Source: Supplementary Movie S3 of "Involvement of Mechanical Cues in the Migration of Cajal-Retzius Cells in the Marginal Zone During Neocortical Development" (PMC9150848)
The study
The authors study Cajal-Retzius cells, early-born neurons that migrate through the marginal zone of the developing mouse cortex. They compare cells from two sources, the cortical hem and the pallial-subpallial boundary, and ask whether mechanical properties of cells and tissue matter for migration.

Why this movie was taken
It tests an inhibitor of cationic mechanosensitive channels, GsMTx-4 (10 µg/ml). Explants of cortical hem from mouse embryos (E12.5) were grown on Matrigel-coated dishes in medium with 1% methylcellulose for about 1-2 days, then loaded with the calcium dye Fluo4-AM. It is a single wide-field fluorescence view (20x objective), with black side bars. Colour is a false-colour scale of dye intensity: blue low, through green and yellow, to red high. According to the paper, GsMTx-4 was added at 5 s and KCl, which depolarises neurons, at 40 s. Recordings were made at one image per 50 ms for 1 min; the playback speed of this file is not stated. No clock or scale bar is visible in the frames supplied.

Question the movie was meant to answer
Does the calcium signal in these cells change during the recording, and if so when, in which cells and in what direction?

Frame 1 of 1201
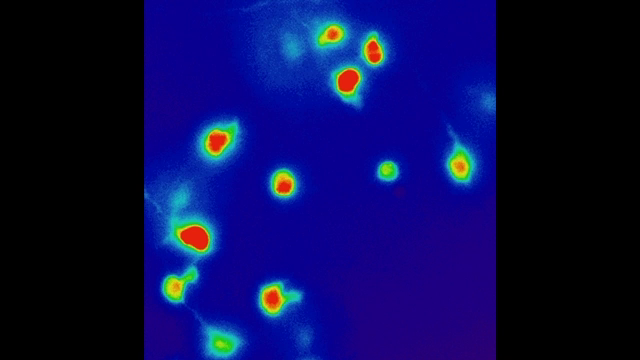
These are probably mostly Cajal-Retzius neurons that have crawled out of the cortical hem explant and spread as single cells, as they would disperse through the marginal zone. Several have the shape of migrating neurons: a rounded soma with a short, thick leading process, or a finer neurite, as in the cell that sends a thin process away from its tapered soma. In neurons generally, pumps keep cytosolic calcium near 100 nM against a steep inward gradient, so opening a channel can raise it quickly. Stretch-gated cationic channels such as Piezo1 could provide a calcium leak linked to membrane tension; GsMTx-4 blocks such channels, so a fall after its addition would suggest they were open at rest. KCl should then open voltage-gated calcium channels, testing whether the cells remain excitable.

This frame precedes both additions and gives the baseline. Fluo4 signal is strong in most somata and weaker in processes, and differs widely between cells. Because Fluo4 is not ratiometric, dye loading, cell thickness and focus could explain those differences as well as calcium, so each cell must be compared with itself. The brightest somata already sit at the top of the scale, where a further rise would be hidden; dimmer cells, including a small round one without a visible process, leave more room.

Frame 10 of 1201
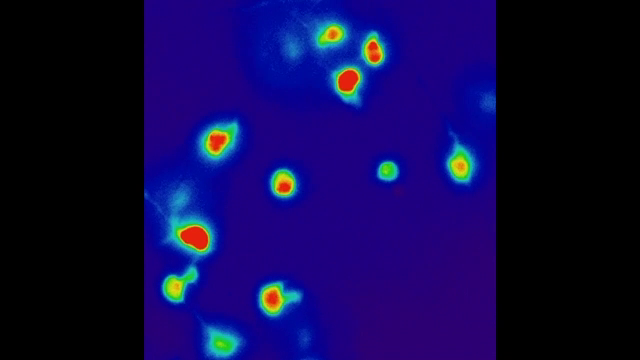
The cells show no calcium event in this first half second (about 0.45 s at 50 ms per image), well before GsMTx-4 is due at 5 s. No soma or process flares, so no cell visibly fires a spontaneous transient, which in neurons typically rises within a fraction of a second and decays over seconds. Influx and pumping therefore look roughly balanced, although a change in the saturated somata could be missed. Somata and leading processes also hold their shape, as expected because migration takes minutes.

Fluo4 signal does slip slightly in the unsaturated cells, including the small round one and the tapered one with the fine neurite. The cell-free background dims at the same time, so this is more likely bleaching or settling illumination than calcium leaving the cells. That matters for the drug test: a slow, shared decline already exists without inhibitor, so a GsMTx-4 effect would have to exceed it or change its slope after 5 s.

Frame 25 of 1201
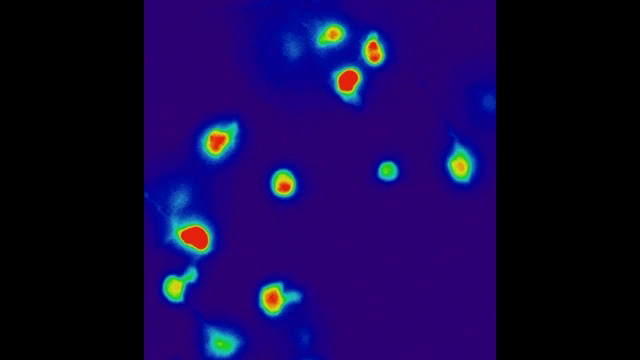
The cells remain at rest about 1.2 s in, still before GsMTx-4 is due at 5 s. No soma brightens, and no rise travels along a process or passes between the closely spaced neurons, so any calcium leak through open channels is probably still matched by pumping and exchange.

Fluo4 signal keeps drifting down slowly and without a step. It weakens in the out-of-focus cells and the fine neurites, and the hottest areas shrink slightly in some somata, such as the round cell with one bright pole. The cell-free surroundings fade along with them, which supports the earlier reading of bleaching or settling illumination, since cells lowering their calcium independently would not darken empty substrate. A small real fall in calcium could still hide within this drift. Any inhibitor effect would therefore be most convincing if somata fell faster than their surroundings, or if some cells departed from the common trend.

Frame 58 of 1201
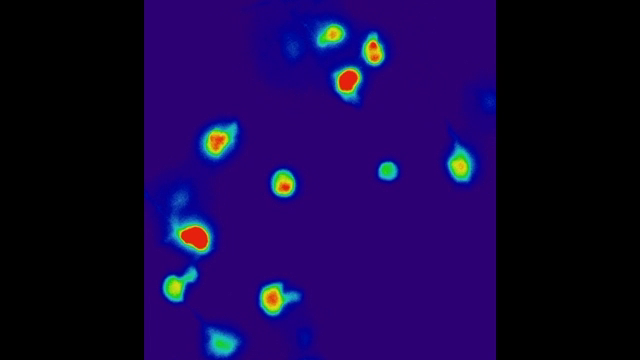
The cells are still in their undrugged resting state at about 2.9 s: no soma fires a calcium transient, and no leading process brightens or changes shape. Fluo4 signal instead sinks gradually in all of them. The soma with the short pointed process loses about three quarters of its hottest area, the one with the blunt side process loses nearly all of it, and the fine neurites and out-of-focus cells fade. Neurons with independent calcium histories would be unlikely to decline so smoothly together, so bleaching of the dye remains the likelier cause, although a shared slow fall in calcium is possible. The two brightest somata join in: their saturated centres hide any change, but their hottest areas shrink at the edge by about 8%.

One earlier argument needs softening: in wide-field imaging, haze around cells is partly their own out-of-focus light, so its dimming cannot by itself separate bleaching from falling calcium. Much of the empty substrate now also sits near the bottom of the scale, so each cell's own slope before 5 s is the better reference for GsMTx-4.

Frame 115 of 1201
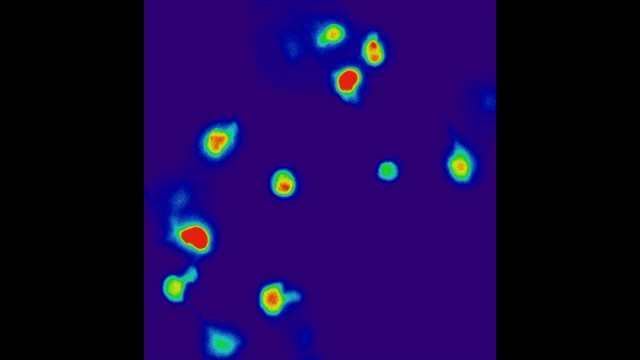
The cells show no fall in calcium by about 5.7 s, some 0.7 s after the reported addition of GsMTx-4. Fluo4 signal keeps drifting down together, more and more slowly, past 5 s and until about 5.55 s, with no change of slope at the stated time and no transient in any soma. This slowing is what the fast phase of bleaching or settling illumination would give. In the last 0.15 s the direction reverses: the small round cell, the tapered and pointed-process somata, the out-of-focus cells and the haze around them all step up slightly but clearly above the flicker. Block of an inward leak should lower calcium, and scattered cells would hardly change in the same instant, so a change in the light is likelier than influx.

The inhibitor has had little time to act. GsMTx-4 is a peptide that partitions into the lipid membrane (PMC9449670), and it must first mix through viscous methylcellulose medium. Even after block, pumps would need time to lower calcium. No soma is displaced, so liquid has not visibly pushed the cells.

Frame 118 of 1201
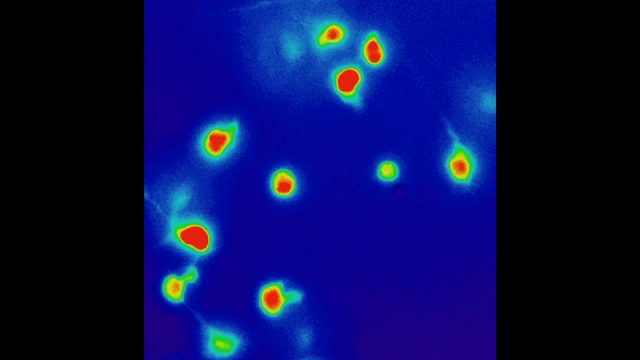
The cells have probably not raised their calcium here, although Fluo4 signal jumps in all of them at once between about 5.7 and 5.85 s, greatly enlarging the slight step at 5.7 s. The small round cell, the tapered cell and its fine neurite, and the out-of-focus cells all brighten within a few images, but so does the cell-free substrate, which has no cytosol to fill with calcium. A peptide mixing through methylcellulose would reach scattered cells at different times, and blocking an inward leak should lower calcium. Extra light or a shift in the liquid surface during pipetting fits better. A real mechanically triggered influx could be hidden beneath it, so each cell's gain must be judged against the background and by whether it outlasts the disturbance.

No soma moves or changes shape. If this jump marks the liquid's arrival, the inhibitor reaches the dish at about 5.7 s rather than 5 s, and everything before that is still baseline.

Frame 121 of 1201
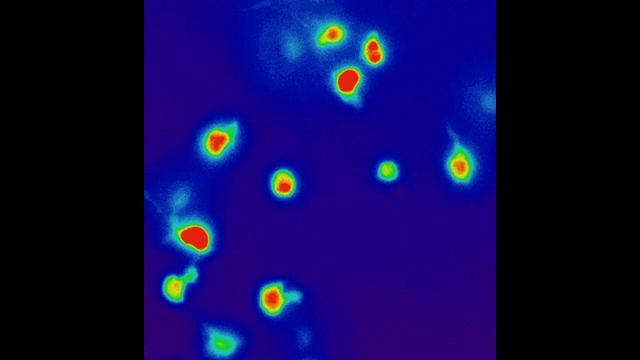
The cells probably keep their calcium steady while the brightening at 5.85 s begins to fade. By 6.0 s Fluo4 signal has fallen in every unsaturated cell at once: the small round cell, the tapered soma with its fine neurite, and the neuron with the bulb-ended process, whose hot centre shrinks. The empty substrate darkens with them and faster, losing about half of its gain, whereas the small round, tapered and pointed-process somata give back only about a fifth to a quarter of theirs. That difference could hide a small real influx, but the scale is not linear and is cut off at the bottom, so equal losses of light need not look equal in a soma and on bare substrate.

Neuronal somata usually need hundreds of milliseconds to seconds to clear a calcium load, and cells of different size would not start together, so the shared first drop still favours an optical disturbance, perhaps from pipetting. It should not be read as GsMTx-4 closing channels: it undoes part of the preceding jump. The two brightest somata stay saturated, so they cannot settle the matter.

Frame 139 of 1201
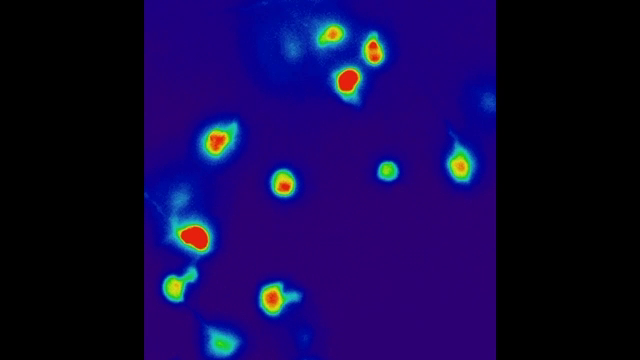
The cells probably still hold calcium close to its resting level at about 6.9 s, while the light disturbance around them dies away unevenly. Fluo4 signal does not simply sink: at about 6.3 s the upper-group cells and the soma with the short pointed process brighten again for a moment, together with the nearby empty substrate, while the cells on the other side barely change. A patch of substrate has no calcium to report, so this second flicker is again probably optical, such as liquid or its surface still moving. After it, all unsaturated cells lose signal together, and none drops alone.

The empty substrate dims first in the region far from any soma, then closer to the cells, so this is not just haze following falling calcium inside them. A slow decay of stray light after the disturbance would explain this pattern. GsMTx-4 reducing a resting calcium leak remains possible, because pumps could lower calcium this gradually. Such an effect should make somata continue to fall after the surroundings level off. So far they have not separated, and no soma or leading process has visibly changed shape.

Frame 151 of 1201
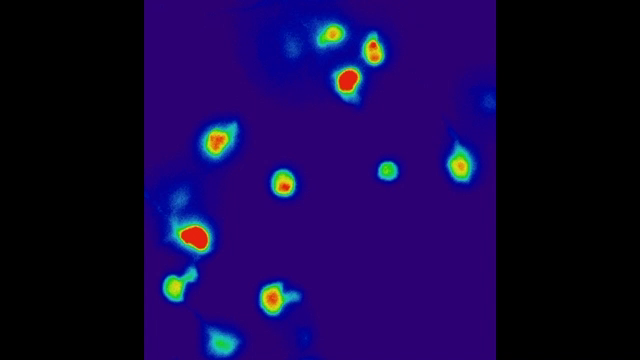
The neurons continue a shared loss of Fluo4 signal to about 7.5 s, and none fires a transient or switches abruptly to a lower level. The soma with the short pointed process cools steadily over the whole 0.6 s and loses nearly all of its hottest area, and the round cell's hot pole, the small round cell, the fine neurites and the out-of-focus cells weaken with it. Every measurable soma is still somewhat brighter than just before the jump at 5.7 s, so most of this fall is the disturbance still fading. GsMTx-4 reducing a resting cation leak while pumps and exchangers keep exporting calcium could add to it, but it would look the same, and a similar drift was present before the drug.

My proposed test, somata falling after their surroundings level off, now fails: most empty substrate has reached the bottom of the scale, where further dimming is hidden. Cells departing from the common trend would be more telling, and none clearly does. Somata and leading processes keep their shape.

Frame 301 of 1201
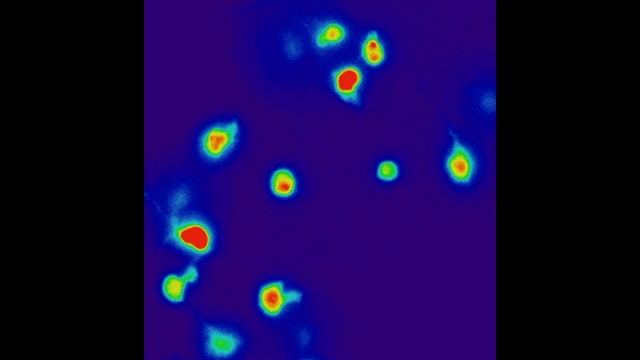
The neurons stop losing Fluo4 signal at about 8.5 to 9 s and then brighten slowly together for some 5 s, peaking at about 13 to 15 s. This is the opposite of what block of a resting cation leak should do. By 15 s every unsaturated soma is brighter than just before the jump at 5.7 s, so some 9 s after its probable delivery GsMTx-4 has produced no visible fall in calcium. Either the tension-gated leak is small, the peptide has not reached effective levels through the methylcellulose, or store release and other channels maintain resting calcium.

The gain is largest in the small round cell, then in the dim out-of-focus cell, the tapered, bulb-ended and blunt-process somata, and small in the pointed-process soma and upper group. The dimmer cells also gained most from added light at 5.85 s, so much of this ranking comes from the display scale. Slow calcium entry into all cells is possible, for instance after the mechanical disturbance, but the haze, fine neurites and nearby empty substrate brighten too, so settling liquid, focus or illumination is likelier. No cell fires a transient or retracts a process.

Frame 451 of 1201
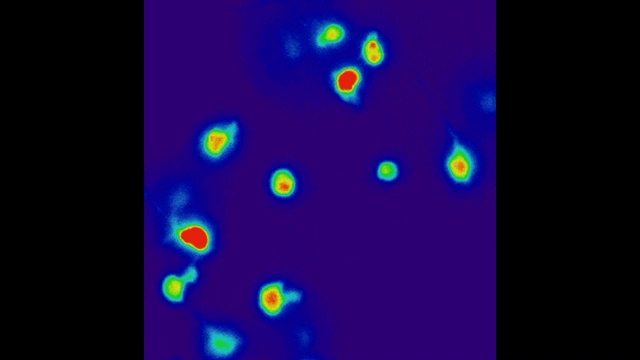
The neurons go back to a slow, shared loss of Fluo4 signal between 15 and 22.5 s, with no transient in any cell. The somata with the short pointed process and the blunt side process lose part of their hottest signal, as does the bright pole of the round cell, and the out-of-focus cell near the bulb-ended neuron and the small round cell cool to a similar extent. The tapered soma changes least. Even the saturated somata give up a little hot area, about 6%.

The slow gain of the previous interval has turned round in every cell at nearly the same time, which argues against separate calcium entry into each one. It is not fully undone: the tapered, small round and blunt-process somata are still above their low point near 8.7 s, whereas the upper group and the pointed-process soma are below theirs. By now GsMTx-4 has had about 17 s to mix and bind, so some block of a small resting leak, with pumps drawing calcium down, is possible. Fine neurites and haze fade in parallel, however, so bleaching explains the drift as well. Somata and processes hold their shape, leaving no sign that the inhibitor has disturbed the neurons abruptly.

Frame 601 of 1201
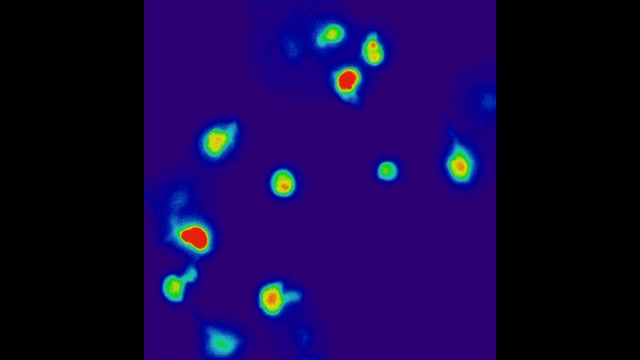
The neurons keep losing Fluo4 signal slowly and together up to 30 s, about 25 s after the reported GsMTx-4 addition, and none fires a transient. Every measurable soma falls slightly faster than in the previous 7.5 s: the one with the short pointed process has cooled gradually, the round cell's hot pole has shrunk, and the small round and bulb-ended cells fade most in proportion. Even the saturated soma near the upper pair loses about a tenth of its hottest area, so the decline probably reaches the brightest cells as well.

If GsMTx-4 had closed a resting cation leak, calcium would be expected to fall and then settle where pumping matches the remaining influx. No levelling appears, which suits continued bleaching. Simple bleaching should slow down rather than speed up, but the last of the slow gain near 15 s may have masked it earlier, and late delivery of the peptide through methylcellulose could also prolong a real fall. Without an untreated recording these cannot be separated. Somata and processes keep their shape, so the cells look intact ahead of KCl, due at 40 s.

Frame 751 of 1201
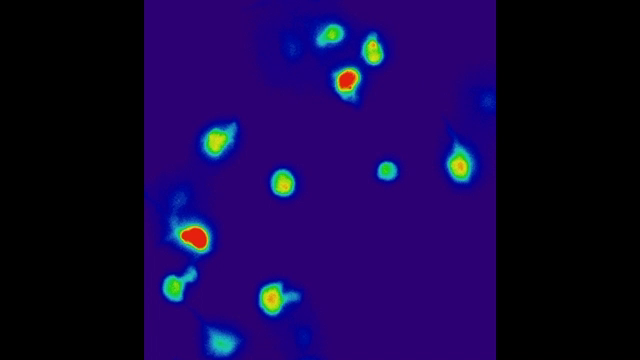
The neurons remain quiet up to 37.5 s, still before KCl is due at 40 s, and Fluo4 signal continues its slow decline with no transient and no step. All cells fall, but not equally: the dim soma of the upper group loses most, then the bulb-ended and small round neurons, while the tapered soma loses least and the pointed-process, blunt-process and round somata lie between. The saturated soma near the upper pair gives up more hot area at its lower edge, about 16%, and the other saturated soma about 6%, probably because it lies further above the top of the scale.

The spread could mean that cells lower their calcium at different rates, but the display scale is not linear and exposure or focal depth may differ across the field. About 32 s after the reported GsMTx-4 addition, no cell has settled at a clearly lower plateau. A small block of resting cation entry, with pumps lowering calcium, remains possible, but bleaching is enough to explain the common trend. The neurons keep their somata and processes in place, so no gross damage is visible. Most somata now have room on the scale to reveal a rise if KCl opens voltage-gated calcium channels.

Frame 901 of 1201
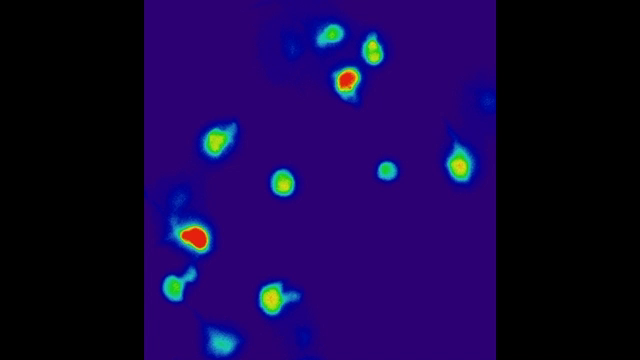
The neurons show no KCl response by 45 s, about 5 s after its reported addition. Depolarisation should open voltage-gated calcium channels and hold calcium up for seconds, yet no soma or process brightens, even in dimmer cells such as the small round one, which have ample room on the scale. Instead the slow shared loss of Fluo4 signal runs on across 40 s without an obvious change of slope: the soma with the blunt side process and the tapered soma lose hot signal, and the saturated soma near the upper pair gives up more of its lower edge.

KCl has probably not yet reached these cells through the viscous methylcellulose, or was added later than stated; no brightening like that of frame 118 marks its arrival here. Young neurons with few calcium channels, or calcium channels affected by the inhibitor, are less likely explanations but remain open. Until some cell responds, the neurons' excitability is unproven, and the lack of transients under GsMTx-4 cannot be credited to the drug.

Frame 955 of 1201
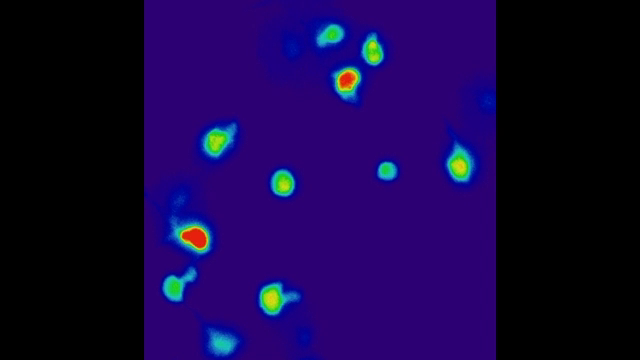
The neurons still show no response to KCl at about 47.7 s, nearly 8 s after its reported addition. Fluo4 signal slips a little further in all of them: the soma with the blunt side process and the tapered soma lose the last of their hotter centres, and the saturated soma near the upper pair gives up more hot area. The bulb-ended neuron falls along with the rest, by as large a proportion as almost any cell, so it gives no hint of an early response.

Voltage-gated calcium channels open within milliseconds of depolarisation, so channel or dye kinetics cannot explain a silence this long. Slow spread of KCl through the methylcellulose or a later addition remains likelier, though the growing delay gives slightly more weight to weak excitability or off-target channel block by the inhibitor. The somata and processes keep their shape, with no sign of swelling or of liquid arriving.

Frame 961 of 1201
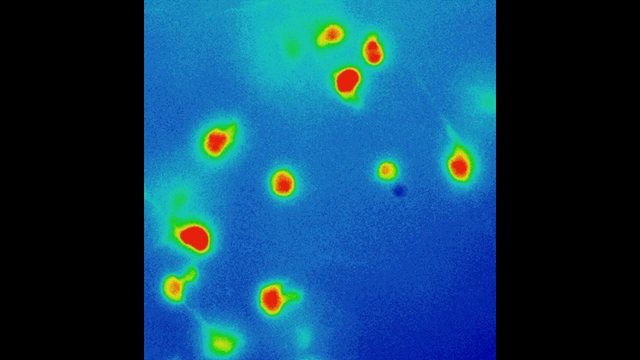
The neurons may be starting to respond to KCl at about 48 s, but this jump alone does not show it. Between about 47.8 and 47.95 s, Fluo4 signal rises in every measurable cell, including the small round cell, the bulb-ended neuron and the out-of-focus cells, then holds to 48.0 s. Depolarisation could open voltage-gated calcium channels that fast, but KCl spreading through methylcellulose should reach separate cells at different times.

The empty substrate brightens too, unevenly and by an amount not clearly different from the cells' gain, and a dark spot beside the small round cell suggests something blocking diffuse light. As in frame 118, added light or a disturbed liquid surface probably explains much of the rise. If this marks KCl delivery, the silence since 40 s reflects late addition, and I should not have given more weight to weak excitability or channel block. True influx should keep somata high after the background fades. No cell has changed shape.

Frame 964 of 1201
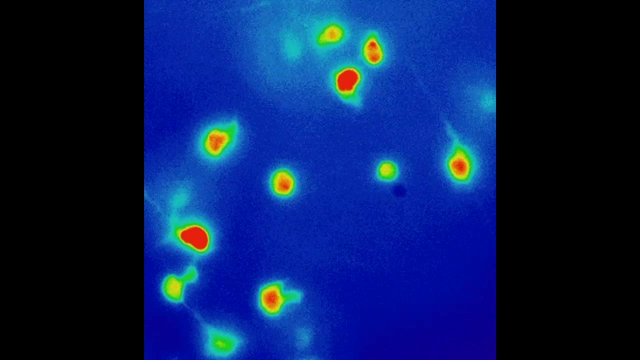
The neurons have not shown a KCl response yet: the rise at 48 s was mostly an optical disturbance, because it is already receding about 0.15 s later. Fluo4 signal has dropped together in the pointed-process soma, its round neighbour, the small round cell, the bulb-ended neuron and the out-of-focus cells, by roughly a quarter to a third of what each had gained, and the empty substrate gives back a similar share. Calcium entering through voltage-gated channels under sustained depolarisation would persist, and neuronal somata could not begin pumping out such a load so fast or in such unison. My suggestion that the cells might be starting to respond is therefore weakened.

This rise and first fall resemble the brightening around frame 118, so KCl has probably just been pipetted, later than the stated 40 s, and must still reach the cells through the methylcellulose. Much of the extra light remains, so the hot centres kept by the tapered and blunt-process somata cannot be read as early calcium entry. Somata and processes hold their shape.

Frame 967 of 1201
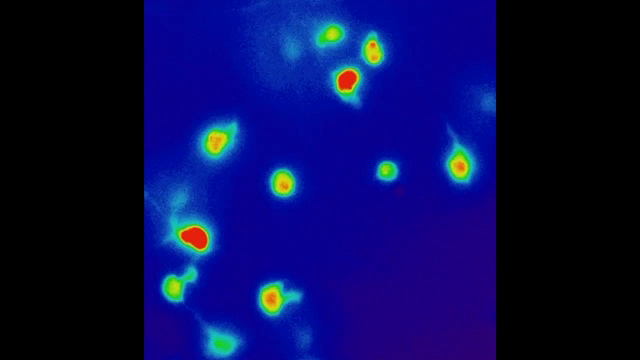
The neurons still show no calcium response to KCl at about 48.3 s, because the brief brightening keeps draining from all of them together. Within 0.15 s Fluo4 signal falls again in the tapered and blunt-process somata, the pointed-process soma, its round neighbour, the small round cell and the bulb-ended neuron, and the empty substrate darkens with them toward the lower end of the scale. The dark spot beside the small round cell almost vanishes as the diffuse light goes, as expected if it was blocking that light rather than reporting anything in the cell.

The brightening is not over. Every unsaturated soma is still clearly above its level at 47.7 s, and the substrate is also still lit. After the first disturbance near 6 s, the small round cell and the substrate beside it were left raised by very similar amounts, so stray light is enough to explain the excess, although a little calcium entry could hide in it. Pumps and exchangers could hardly clear a real load this fast while KCl kept the membrane depolarised. The saturated somata are uninformative, and no cell changes shape.

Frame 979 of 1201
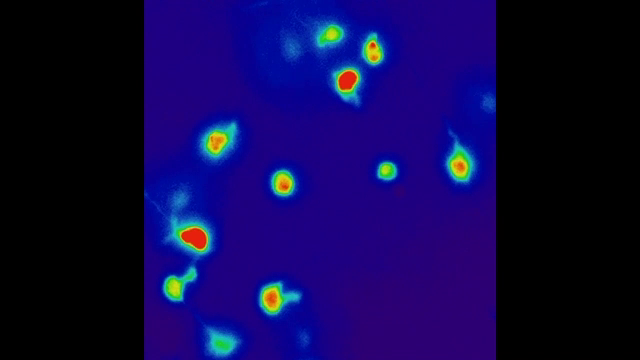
The neurons may be taking up a little calcium by about 48.9 s, but the gain is small and unproven. It comes in two parts. At about 48.6 s all cells and the empty substrate brighten together for an instant, as at 6.3 s, and this flicker is probably optical. After it the somata part from their surroundings: the substrate darkens sharply, while the round cell, the pointed-process, bulb-ended, blunt-process and small round somata and the elongated upper cell hold or warm slightly, so fading stray light cannot explain their level. Weak opening of voltage-gated calcium channels as the first KCl arrives could.

A sharper focus is at least as likely. Every soma outline tightens, the fine neurite of the tapered cell becomes crisper and the halos shrink, whereas calcium entry should brighten each cell's own halo along with its centre. The tapered soma gains little and the out-of-focus cells do not gain. KCl depolarisation should normally produce a larger, sustained rise, so excitability remains unproven.

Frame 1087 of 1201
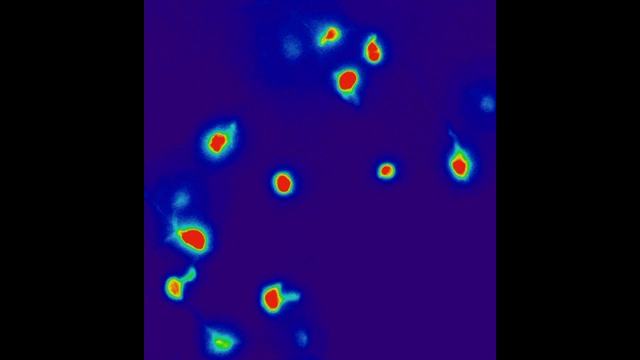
The neurons now probably respond to KCl, although a change of focus produces part of the picture. From 48.9 s Fluo4 signal climbs in every measurable soma, half of the rise falling within 49.2 to 49.4 s in all of them, and peaks between about 50 and 51 s. The small round cell acquires a hot core, as do the tapered, blunt-process and round somata, and the bulb-ended process brightens too, though the tapered cell's fine neurite does not. Depolarisation opening voltage-gated calcium channels would produce such a rise, and the empty substrate darkens meanwhile, so stray light cannot.

Focus changes at the same moment. Centres brighten while rims dim, and outlines shrink by about 10 to 15%, more in the out-of-focus cells, and stay narrower. Concentrated KCl drawing water out of the cells could add to this. Summed over each unsaturated soma and its rim, the signal grows less than the core, by roughly a fifth, which is the better evidence for calcium entry. The near-perfect unison also suits a focal shift, unless flow swept KCl across the whole field.

The bulb-ended, out-of-focus and dim upper cells are already sagging by 54.3 s; the others look flat because they are saturated. Late delivery better explains the silence after 40 s, but excitability is likely rather than proven.

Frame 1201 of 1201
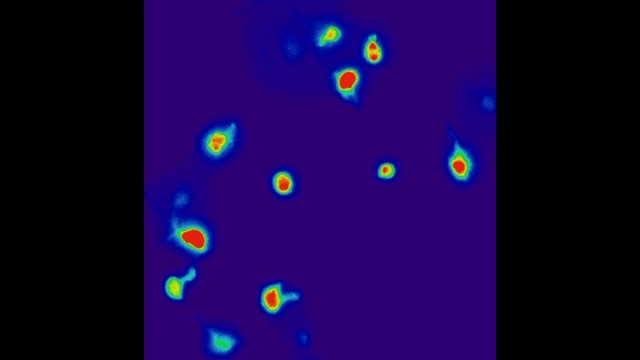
The neurons keep losing their KCl-associated calcium signal between 54.3 and 60 s, continuing a fall that began at about 51 s, and show no second rise. Fluo4 signal sinks steadily and in near unison: the pointed-process soma loses most of its hottest core, its round neighbour and the small round cell shrink theirs, and the elongated upper cell keeps two separate hot spots. The tapered soma keeps its hot centre better. Most cells fall about 1.5 to 2.5 times faster than during the drift before 40 s, and their outlines do not widen again. Steady bleaching at the earlier rate or a simple return of the old focus would therefore not be enough. Inactivation of voltage-gated channels, with pumps and exchangers clearing calcium, could supply the rest, although the out-of-focus cells and fine neurites fade too and stray light may still be settling.

Somata and processes hold their overall form, with no gross damage visible. Across the recording, the clearest lasting change is the widespread rise near 49 s, although refocusing clouds its size. No distinct drop follows GsMTx-4, and without an untreated recording this movie cannot show whether the inhibitor reduced resting entry.

